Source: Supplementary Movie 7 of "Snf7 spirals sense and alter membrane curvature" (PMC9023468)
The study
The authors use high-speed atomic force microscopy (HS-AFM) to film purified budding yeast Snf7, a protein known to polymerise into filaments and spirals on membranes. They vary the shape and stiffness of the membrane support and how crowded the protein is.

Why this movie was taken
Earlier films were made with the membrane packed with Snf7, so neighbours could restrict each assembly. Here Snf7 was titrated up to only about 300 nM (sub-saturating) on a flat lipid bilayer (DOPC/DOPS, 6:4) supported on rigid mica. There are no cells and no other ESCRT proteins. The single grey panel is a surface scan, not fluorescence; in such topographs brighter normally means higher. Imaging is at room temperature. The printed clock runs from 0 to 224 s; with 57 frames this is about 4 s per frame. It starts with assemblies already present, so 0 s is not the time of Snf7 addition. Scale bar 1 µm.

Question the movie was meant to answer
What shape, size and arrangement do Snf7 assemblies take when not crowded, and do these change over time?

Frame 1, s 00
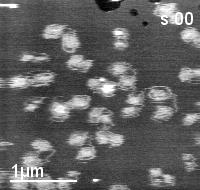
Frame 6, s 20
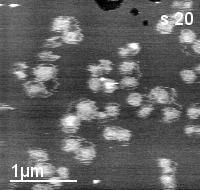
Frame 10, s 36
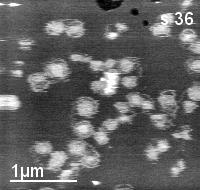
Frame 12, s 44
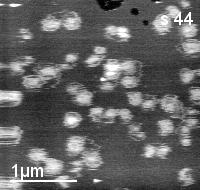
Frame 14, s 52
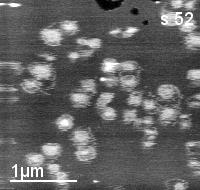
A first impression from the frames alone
The default uncrowded Snf7 assembly is a twin: two coils joined by a slack filament. Seen: most assemblies sit in twos across sizes of roughly 0.15 to 0.3 µm. Partners slide and swivel together for minutes, and strands bow from one disc to the other (68, 124, 136, 208, 216 s). The background describes filaments and spirals, not linked twins. Inference: one filament or bundle coils at each end, so the twin may be the natural form of an open-ended curved polymer when neighbours do not press on it. Crowded films could hide the links.

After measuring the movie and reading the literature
Uncrowded Snf7 coils come as linked twins
When the membrane is not crowded, the yeast protein Snf7 forms pairs of similar-sized coils that stay together and seem joined by a strand. This is real, but it is the stated main result of the source paper for this very movie.

The first reader saw uncrowded Snf7 assemblies on a mica-supported bilayer in twos, joined by slack strands, and proposed one open-ended filament coiling at both ends, with crowding hiding the links. Both parts hold, within limits, and both are the source paper's published result from this movie.

What I could not test comes first. At about 15 nm per pixel no strand can be followed through both coils, linkers were not counted, and my tracking cannot by itself show that pairs last for minutes.

Discs were detected in 57 frames. On average 73% were mutual nearest neighbours, against 60-62% for random placement, spaced about 229 nm. The excess is modest: 50 of 57 frames exceed the random mean, but only 23 of 57 exceed its 95th percentile. Persistence is stronger. Counting each track pair once, 40 of 47 mutual pairs were still close after 20 s, against 64 of 124 non-mutual neighbours, and the difference holds at every matched starting distance. At 40 s it is 18 of 24 against 28 of 52. At 60 s (7 of 9 against 11 of 17) and 80 s (5 of 6 against 3 of 7) the numbers are too few, because many tracks are lost. Persistence for minutes rests on watching the movie and on the paper's traces. Partner sizes correlate at 0.46, against 0.03 for non-partners at the same separations. Displacements over one frame correlate only weakly, 0.16-0.19. Arcs bridge partners in several frames. Pair axes point in all directions, which argues against a double-tip ghost.

Of three other movies, slow growth on PDMS shows pairs by eye. Rapid crowded growth shows no pairing excess in 11 of 11 sampled frames, although packing itself lowers the measure, and the crowded planar film shows none by eye.

The paper reports stable doublets, C-shaped double-ended filaments, about 225 nm separation, matched radii, and splitting followed by re-pairing, plotted in Fig. 5; its pairing was assigned manually. One such recovery is visible here. It also says that on PDMS the connection is lost to view on crowding.

Seen: pairing, short-term persistence, size matching and arcs. Inferred: a single continuous filament and bending-energy relief. Some arcs look multi-stranded, but scan fraying looks the same; I give that 6%. The nearest other description, in a paper I only word-searched, is interconnected curved CHMP4 filament networks.

Verdict: a correct reading, independently recovered and fully reported in the source; nothing biological is left as new.

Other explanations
1. Chance proximity. For: random placement alone gives about 61% mutual pairs, and 34 of 57 frames are within its 95th percentile. Against: 50 of 57 frames above its mean, distance-matched persistence and size matching. About 0.02.
2. Double-tip or scan-line ghost. For: a double tip can duplicate objects. Against: a ghost has one fixed offset, but pair axes cover all directions, and fixed specks and holes are not doubled. About 0.01.
3. Two separate spirals held by adhesion or membrane-mediated attraction, with loose outer turns only looking like links. For: continuity is unresolved. Against: bridging arcs, equal sizes, doublets re-forming after a split. About 0.05.

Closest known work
PMC9023468 (opened; source): same movie, observation, mechanism and remark on crowding. Left as new: nothing biological; only an automatic chance and distance-matched persistence check of pairing that the paper assigned by hand.
PMC4073282 (opened by word search only): recalls that overexpressed CHMP4 makes networks of interconnected, curved but flat filaments; connectivity is alike, discrete equal twins are not described in the passage read.
PMC4720517 (opened by word search only): Snf7 forms spiralling protofilaments on membranes; no hit for doublets.
PMC11919738 (not opened, abstract opening only): Vipp1 spirals, a different protein.

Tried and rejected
Static mutual-neighbour counting gave only a modest excess (73% vs about 61%; 23 of 57 frames beyond the 95th percentile). Frame-to-frame co-motion was too weak (0.16-0.19) to show joint motion. The 60-80 s persistence figures were withdrawn as evidence after counting each track pair once (7/9 vs 11/17; 5/6 vs 3/7). The size correlation fell from 0.63 to 0.46 when limited to matched separations. Strand number was judged by eye and not claimed.

